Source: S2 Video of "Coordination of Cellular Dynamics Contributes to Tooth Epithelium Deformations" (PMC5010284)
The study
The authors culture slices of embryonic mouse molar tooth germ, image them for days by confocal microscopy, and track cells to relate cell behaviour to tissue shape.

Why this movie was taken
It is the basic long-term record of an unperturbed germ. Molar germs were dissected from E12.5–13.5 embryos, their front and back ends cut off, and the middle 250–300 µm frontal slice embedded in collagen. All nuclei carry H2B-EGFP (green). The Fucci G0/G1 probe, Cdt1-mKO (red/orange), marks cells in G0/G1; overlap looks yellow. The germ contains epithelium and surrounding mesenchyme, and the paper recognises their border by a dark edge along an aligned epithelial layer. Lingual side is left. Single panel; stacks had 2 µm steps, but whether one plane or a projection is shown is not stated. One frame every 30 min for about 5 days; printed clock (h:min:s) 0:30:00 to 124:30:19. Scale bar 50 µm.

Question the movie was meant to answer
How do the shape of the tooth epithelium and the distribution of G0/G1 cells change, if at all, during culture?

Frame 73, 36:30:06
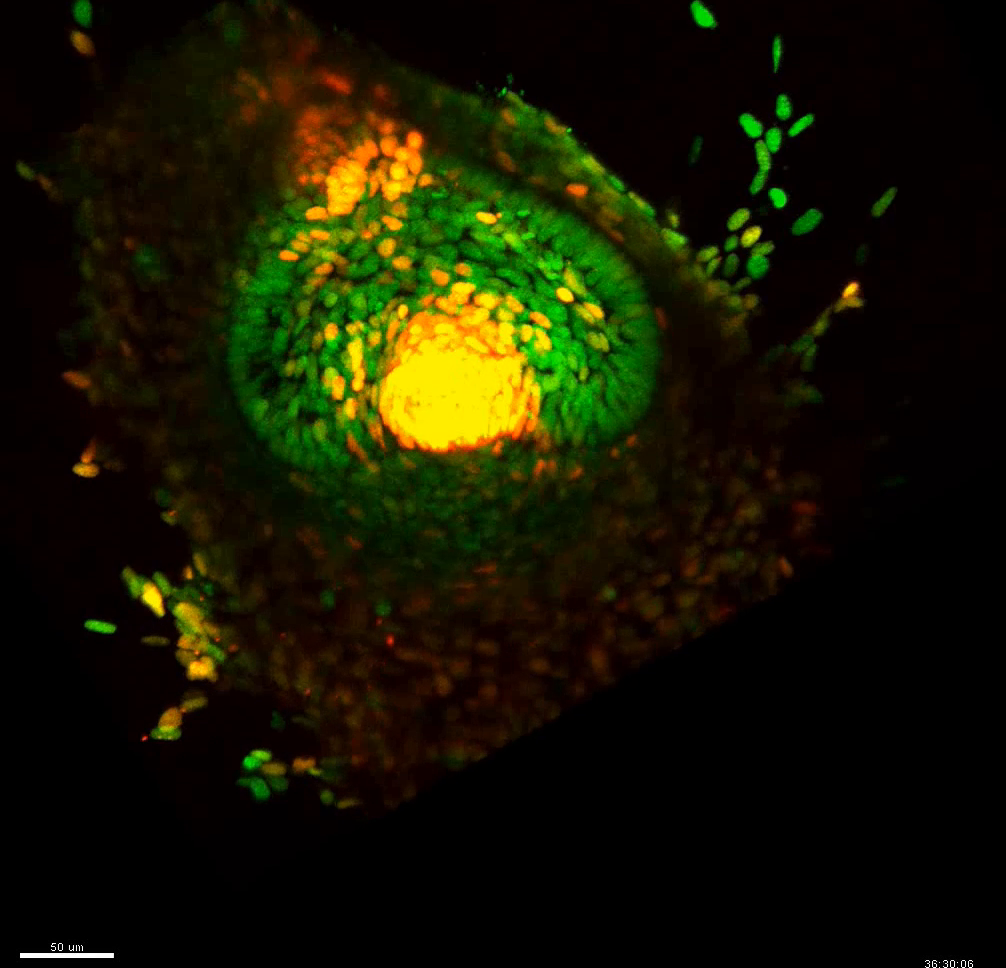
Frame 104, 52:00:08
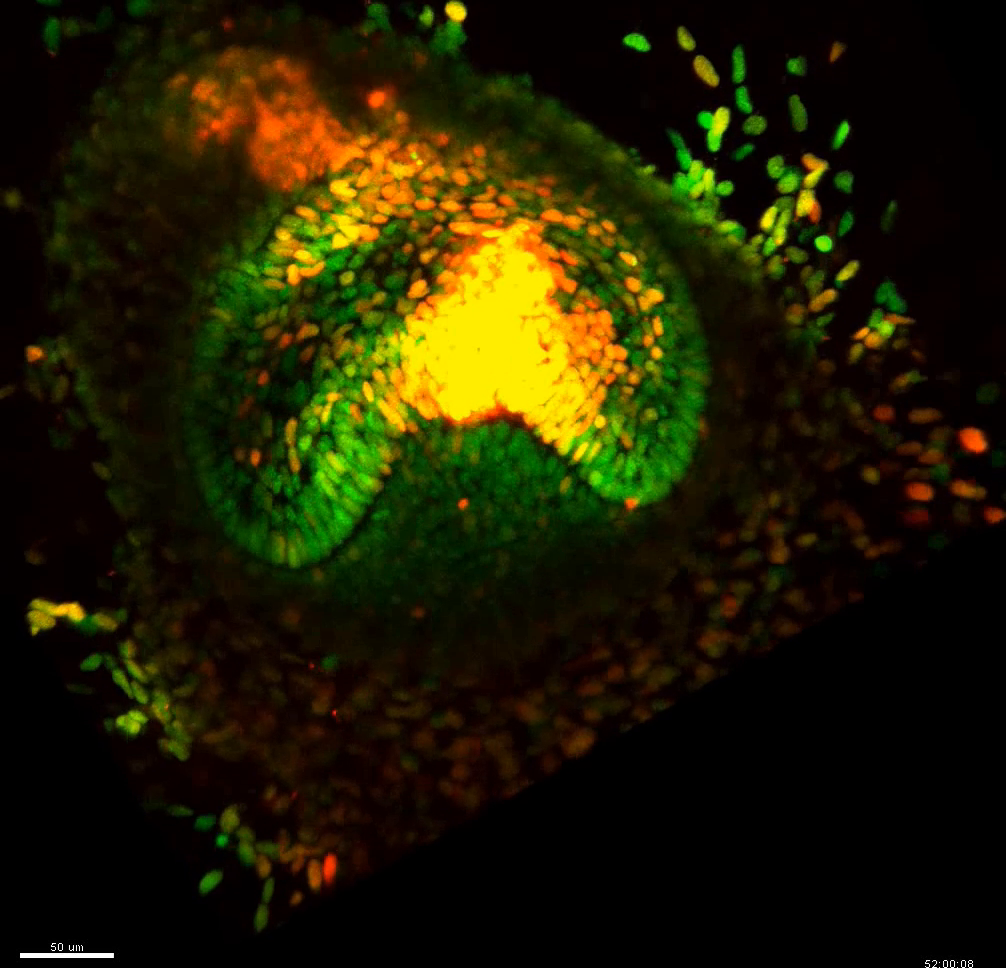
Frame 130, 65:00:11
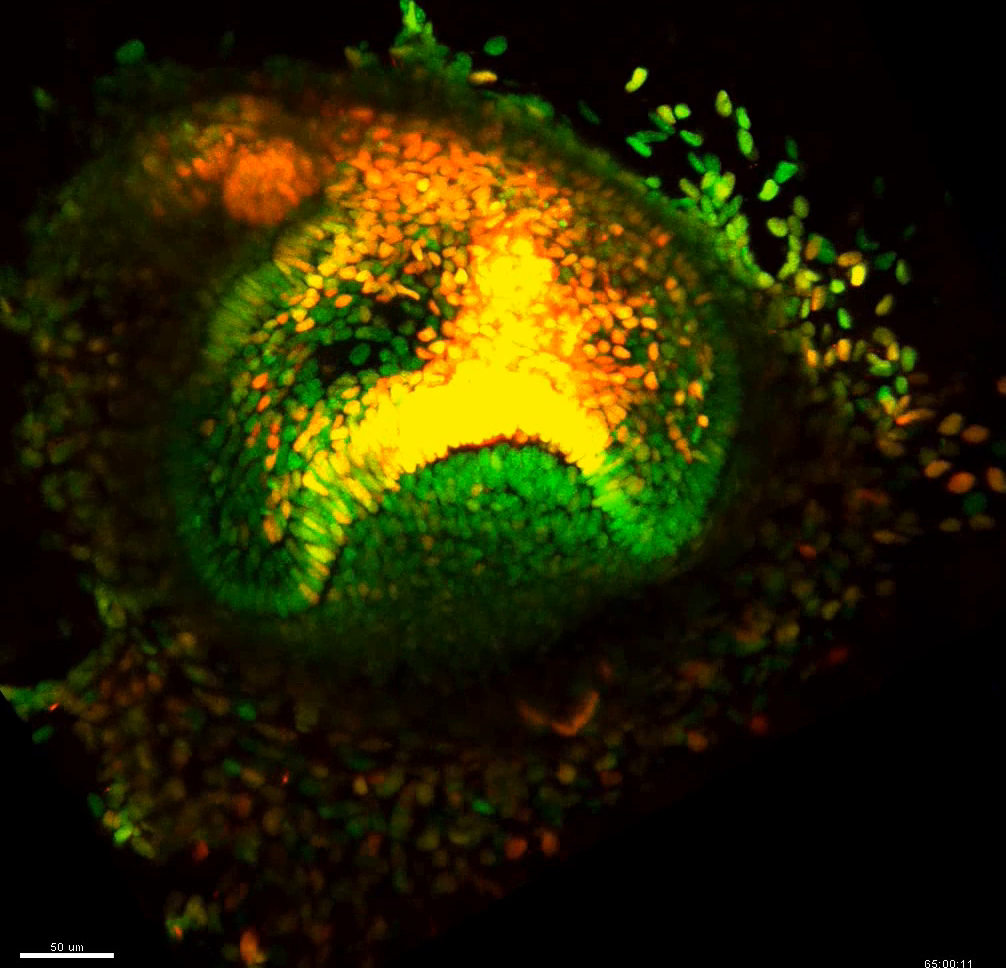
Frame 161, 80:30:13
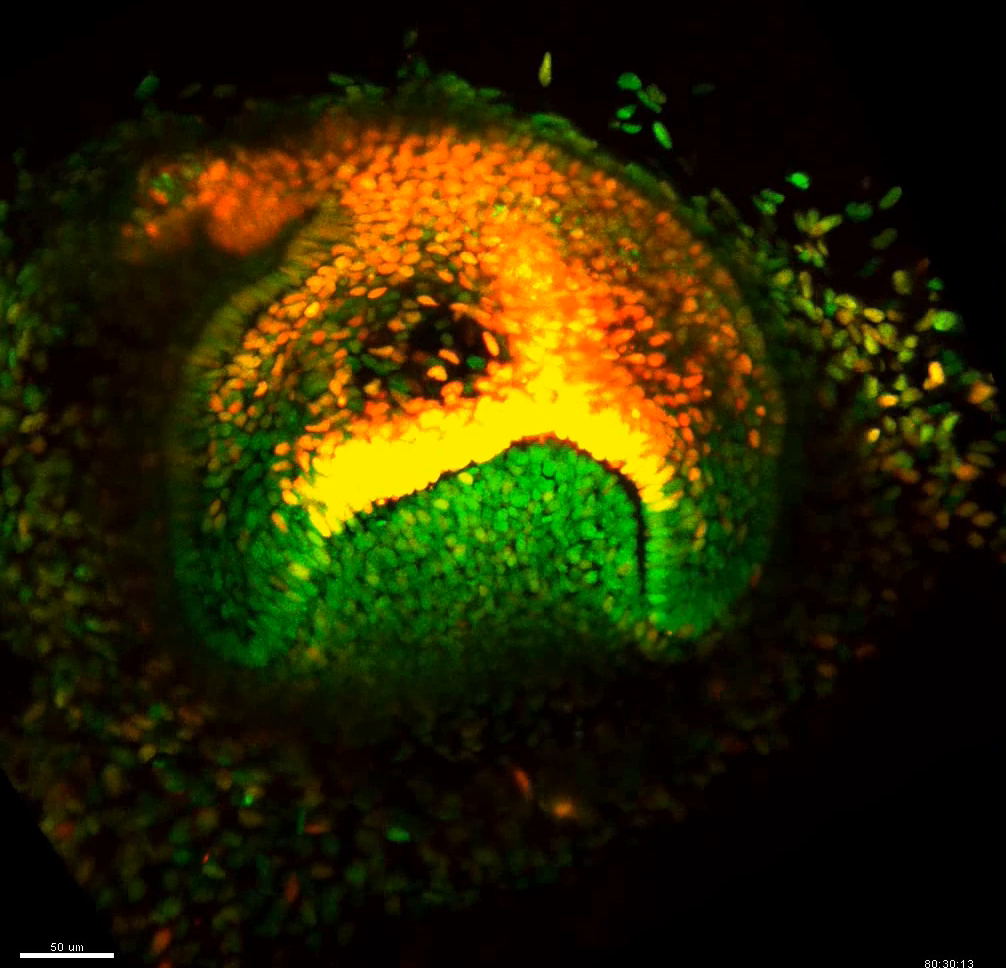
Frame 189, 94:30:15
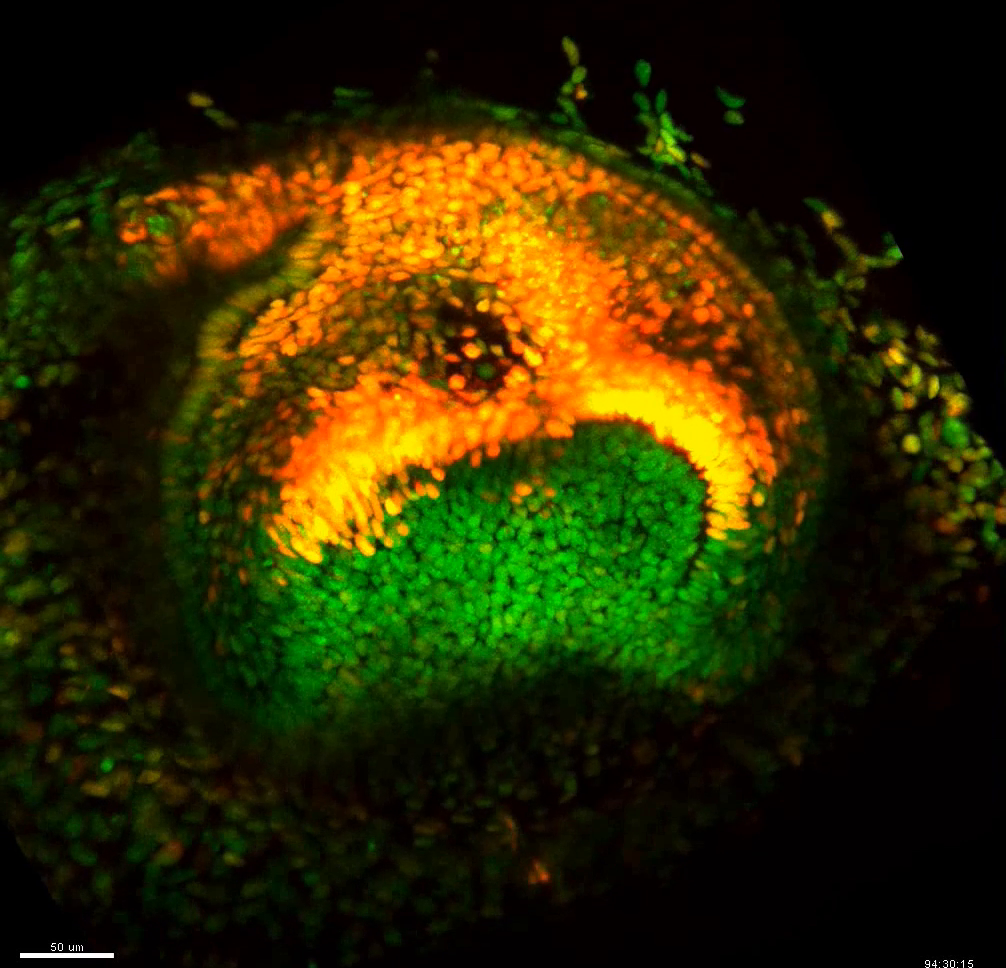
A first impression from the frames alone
A rounded G0/G1-rich body beside the neck becomes a lamina-like strand with a concentric, mKO-poor whorl at its lingual end. Seen: as the neck loses definition, a blurred, rounded mKO-rich body roughly 40 µm across appears lingual to it and is clear from about frame 93. It persists to about frame 185. By frames 192-213 this region resolves into a strand of mKO-positive nuclei joined to the oral side of the germ, with a dark cleft between it and the tall lingual outer epithelium. In about frames 206-227 its far end holds a small H2B-bright, mKO-poor body with a concentric look. The notes describe none of this. Known: in vivo, a lingual extension of the dental lamina can persist as a rudimentary successional lamina in mouse molars, and lamina remnants can form epithelial pearls. Inference: the strand may be persistent dental lamina or oral epithelium, and the whorl a pearl-like or cystic remnant. The simplest alternative is neck or oral epithelium moving into the plane of focus.

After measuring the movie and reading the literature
A pearl-like whorl beside a cultured mouse tooth
In one cultured mouse molar slice, epithelium of the stalk that links the tooth to the mouth lining ends up as a lingual flap rich in G0/G1 cells, and near its tip sits a small ringed ball of nuclei that resembles, but is not proven to be, the epithelial pearls known from this stalk in newborn mice.

The limits come first. This is one germ, with no z-stack, keratin stain or death marker, and none of the other movies offers an independent repeat (0 of 4). What follows is about what can be seen.

The rounded orange body is real but not a new structure. At the start the neck of the bud is continuous with an arc of G0/G1-rich epithelium running lingually along the oral edge. In 16 of 16 sampled frames from 64 to 96 the lingual wall of the neck connects, by eye, to the body as it blurs, dims and brightens again; no single cell was followed. After about frame 186 it is a flap of orange nuclei joined to the top of the germ, with a dark cleft towards the lingual outer epithelium. The authors outlined this flap as epithelium but do not describe it, and their fixed sections show a central neck without it. It is best read as dental lamina plus lingual oral epithelium lying to one side, with focus probably setting when it looks sharp. Why it tips is untested.

The whorl is the more unusual part. A lumpy H2B-bright, mKO-poor core is visible from about frame 130, earlier than reported. Its green/red ratio rises from about 1.2 to 2.6 while its surroundings stay at 0.6-0.75, though sharper focus may add to this. In frames 202-214 an mKO-positive layer lies 7-8 um out and a dark shell 12-14 um out. The layering test is supportive but not decisive: it passes the 95th percentile of random tissue sites in 6 of 14 frames, 6 of 7 from frame 194 on, and never exceeds the highest control. It is already high at frame 140 and low at 170-186, so I withdraw any claim that rings form after the core. The core reaches the field edge near frame 228.

A pearl-like inclusion is the best explanation, at about 60%. Mouse molar dental stalk is reported to contain an epithelial pearl at P2 and to keratinise and degenerate later. What remains new is only the setting: a live slice, an embryonic-equivalent age and the lingual end. The cut oral epithelium may instead have curled around bright debris, which is plentiful on that edge at first.

S4 Fig, which shows this experiment at different depths, was not opened because the call allowance ran out. A side point: the growth maps colour the flap although no tracked cells are seen in it, so those values look extrapolated (inference).

Decisive next step: the original z-stacks around the core, and keratin and cell-death staining in several germs.

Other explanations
For the strand: focus change as the whole explanation (about 8%; as a contributor to when things look sharp, about 85%): body blurred while neighbours are sharp, but the 3D outline also shows the flap; my sharpness measure failed. Rudimentary successional lamina (about 7%): right side and tissue, but the body connects to the neck itself, and the published lamina starts at late embryonic stages, later than the about E14.5-15 equivalent here. For the whorl: surface debris or dead cells only (about 15%): same colours, but layered nuclei lie around it. Small duct, vessel or mesenchymal whorl cut across (about 10%): ringed profile fits; position in the mKO+ strand and the filled H2B core do not. Cycling S/G2/M cells (about 8%): colours fit; lumpy condensed look does not, and no division was noticed at 6-frame sampling, which is too coarse to exclude it. Chance alignment, projection or other (about 7%): no frame beat the highest control. Saturation or compression: under 3% of the case; core R about 55-65 and G about 100-170 in frames 185-221 are unsaturated.

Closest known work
Nearest, opened: PMC4444311, mouse molar dental stalk and rudimentary successional lamina. Same: stalk tissue, lingual-buccal asymmetry, and an epithelial pearl in the central stalk at P2 (Fig 4D caption read, picture not seen), with later keratinisation and degeneration. Differs, and what is left as new: one live slice, about E15-16.5 equivalent, whorl at the lingual end of the flap. Opened passages: PMC6761786, frontal molar slice culture E13.5-14.5; nothing on a flap or pearl in the passages returned. Abstracts only: PMC4178315, newborn dental lamina cysts containing keratin or shed epithelium; PMC6828755 and PMC6985665, lamina rests and mouse successional lamina. A search for pearls or cysts in cultured germs found nothing relevant.

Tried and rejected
Body segmentation by red/green ratio: merged with the enamel organ, unusable for size or focus. Core back-tracking before frame 125: drifted, unused; 9 jumps in frames 160-205. Claim that the core forms first and rings assemble later: dropped, because alignment is already 94.8th percentile at frame 140 and 92nd at 160, low at 170-186, and focus changes too. New-organ reading of the body: rejected on its visible connection to the neck. Splice or duplicate frames: none found; straight black edges look like the edge of a registered field (inference). Independent germ: none usable.

